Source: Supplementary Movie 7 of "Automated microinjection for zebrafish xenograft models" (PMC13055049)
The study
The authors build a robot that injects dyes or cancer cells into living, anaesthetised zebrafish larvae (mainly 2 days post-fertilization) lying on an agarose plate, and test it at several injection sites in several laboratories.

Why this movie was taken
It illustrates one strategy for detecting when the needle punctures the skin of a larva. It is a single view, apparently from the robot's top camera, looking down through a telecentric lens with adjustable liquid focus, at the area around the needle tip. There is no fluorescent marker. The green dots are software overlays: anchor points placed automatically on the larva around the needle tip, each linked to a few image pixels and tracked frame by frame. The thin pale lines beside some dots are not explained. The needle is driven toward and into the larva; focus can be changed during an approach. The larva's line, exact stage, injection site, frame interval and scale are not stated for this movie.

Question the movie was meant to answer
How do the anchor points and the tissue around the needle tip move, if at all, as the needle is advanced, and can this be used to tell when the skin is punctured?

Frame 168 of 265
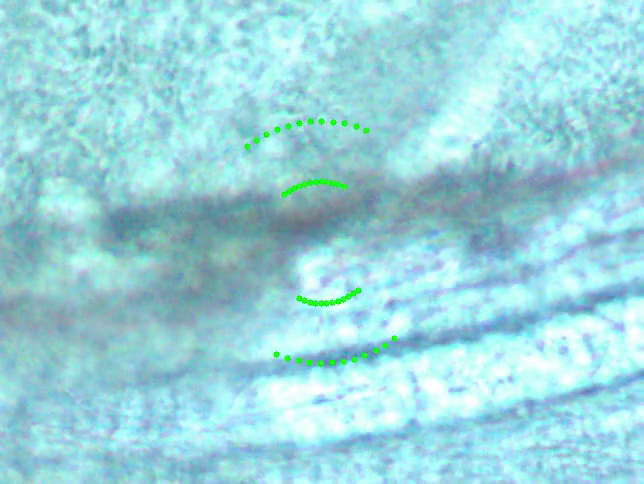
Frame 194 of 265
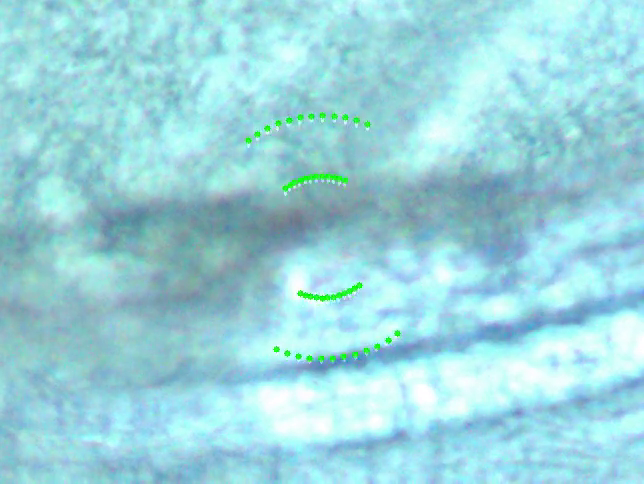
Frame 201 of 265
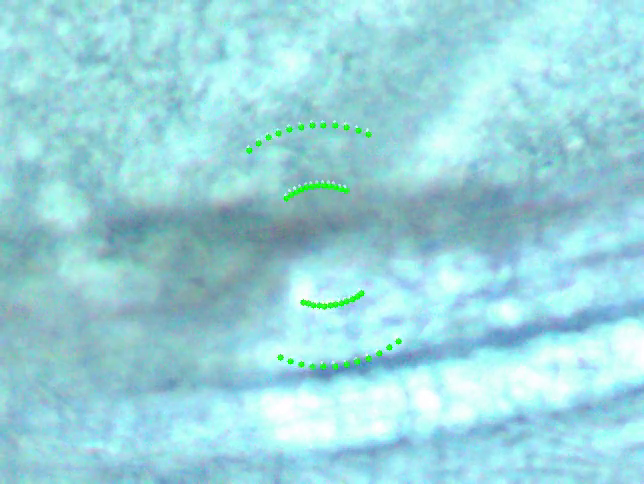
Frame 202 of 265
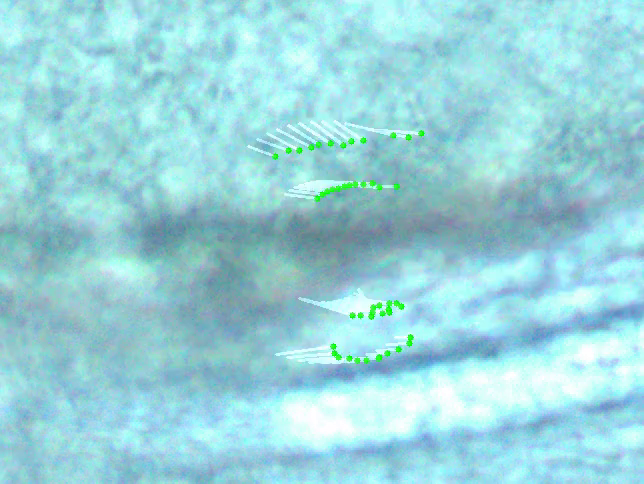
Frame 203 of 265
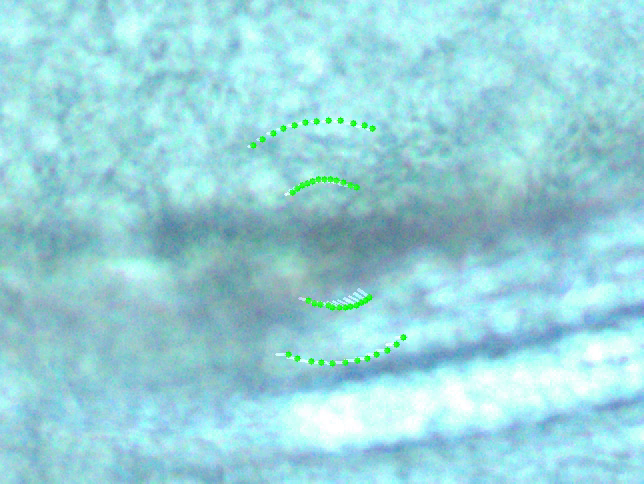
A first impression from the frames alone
Abrupt axial jump in which the yolk margin outruns the notochord and is not undone. Seen: in one frame the tissue jumps along the body axis toward the presumed needle's side. The yolk margin moves farther than the notochord's bright stretch, and the tissue slides a little further at 203 without returning. Inference: after the earlier stall and slight reversal, this fits loaded soft skin and yolk being released relative to the stiffer axis. Whole-body stick–slip or needle withdrawal could also cause it. Blur weakens the comparison between the two tissues.

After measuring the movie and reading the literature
Larval tissue jumps back as needle punctures skin
In one zebrafish larva, tissue near a needle tip is held back as the needle pushes, then jumps within two video frames, most near the tip; the authors already describe such a jump as skin retracting at puncture, and the movie then freezes, so what follows cannot be judged.

What cannot be tested comes first. Movie 7 has no force, needle position, fiducial or tracer, so puncture is inferred. 'Is not undone' cannot be judged, because frames 203-265 are one repeated still. The contrast of soft tissue against stiff axis needs landmarks at equal distance and depth, which this view does not offer.

What is seen, in one jump in one larva, is clear. From frame 201 to 202 the pigmented yolk margin moved about 37 px and the notochord about 22 px; each moved about 10 px more by 203. The difference, about 14 px, compares with a standard deviation of 0.4 px over the 200 earlier steps. Before that, the tissues drifted together, then the margin and notochord stalled near frames 117-122 and slipped back while distant yolk continued. The margin ended 40 px behind, and most of that lag went at the jump. A bright streak beside the tip vanished in the same frame.

The best reading is release of needle-loaded tissue at puncture. The paper says this directly: small collective movements, then a larger one as the skin retracts. Its Fig. 2I shows inner arcs moving more than outer ones at another site.

Movie 11 supports this with limits. A large jump occurs during needle advance in 3 of 3 larvae. At every-fifth-frame sampling it takes one interval in the first, two in the second and at least three in the third, so abruptness varies. The puncture banner follows in 2 of 3, and the height rises only then. In larva 1 the height is flat within 0.001 mm at the jump and then falls, so that case argues less strongly against withdrawal than larva 2, where it falls throughout. Motion peaks near the needle in 2 of 2 mappable larvae, but every accepted tile moved substantially: at least 29 px against a peak of 49, and 17 against 41. Part of the recoil is therefore probably a shift of the body as a whole.

Evidence also runs against the yolk-versus-axis explanation. Distant yolk, which is also soft, moved least in Movie 7 (15-18 px, weak match scores), so distance from the tip explains the pattern at least as well. Only 64 of 110 tiles matched reliably at the jump, and early drift overpredicts the final position.

Rupture followed by rebound or a force drop is known in rat brain and zebrafish embryos. What is left as new is one measured lag and release, without scale or time. The finding is real, and ordinary for this movie.

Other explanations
1. Whole-body shift on the agarose: likely a contributor (about 70%), unlikely the whole cause (about 10%). For: all accepted tiles move the same way at 201-202 in Movie 7; large shared motion in 2 of 2 mapped Movie 11 larvae. Against: more than twofold regional differences and the streak collapse. Fiducials needed; none available.
2. Needle withdrawal (about 5%). Against: Movie 11 heights fall or stay flat at the jump and rise later. Untested in Movie 7, which has no height display.
3. Missing or dropped frames before 202 (about 10%, compatible with release). Frame interval unknown, so speed is unknown.
4. Focus or stage step (about 3%). For: fine image content jumps at 202. Against: unequal regional shifts.
5. Stiffness contrast between soft tissue and axis (about 25% as a contributor). Confounded with distance, depth and blur.
6. Twitch (about 3%): larvae were anaesthetised; not tested further.

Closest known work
Nearest: PMC13055049 (source, passages opened): same event, same explanation. Left over here: a measured lag and its regional release in 1 larva.
PMC8323825 (passages opened): electrodes dimple rat brain membranes, which rupture and rebound with a force drop; same mechanics, different tissue, force measured.
PMC11842578 (passages opened): force rises then drops sharply at puncture of zebrafish embryos; force rather than tissue motion.
PMC6357019 (passages opened): review citing vision-based force measurement and dimple-angle tracking in spherical cells.
PMC10825123 and PMC12510664, passages opened: robots that inject larvae; no recoil-based puncture detection in the passages found.

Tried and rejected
Phase correlation at the jump disagreed with template matching in some regions (trunk and upper right 18 px, left axis 12 against 15 px) and was replaced. Matches over the streak, the pale area and the right trunk (-20 to +80 px) were set aside as possible shading or overlay matches; right-trunk tracking also differed between one-frame (76 px) and five-frame (44 px) steps. Anchor centroids by fixed bands failed because tissue was included or bands were empty. Extrapolating early drift predicted 113 px for the margin at 203; about 89 px was observed, and 79 and 98 px for notochord and upper yolk, so return to a constant-speed path is not shown. Movie 11 larva 1 gave only 15 accepted tiles with conflicting vectors. Global motion plots of Movies 8 and 11 were dominated by view switches, so Movie 8 was not scored.

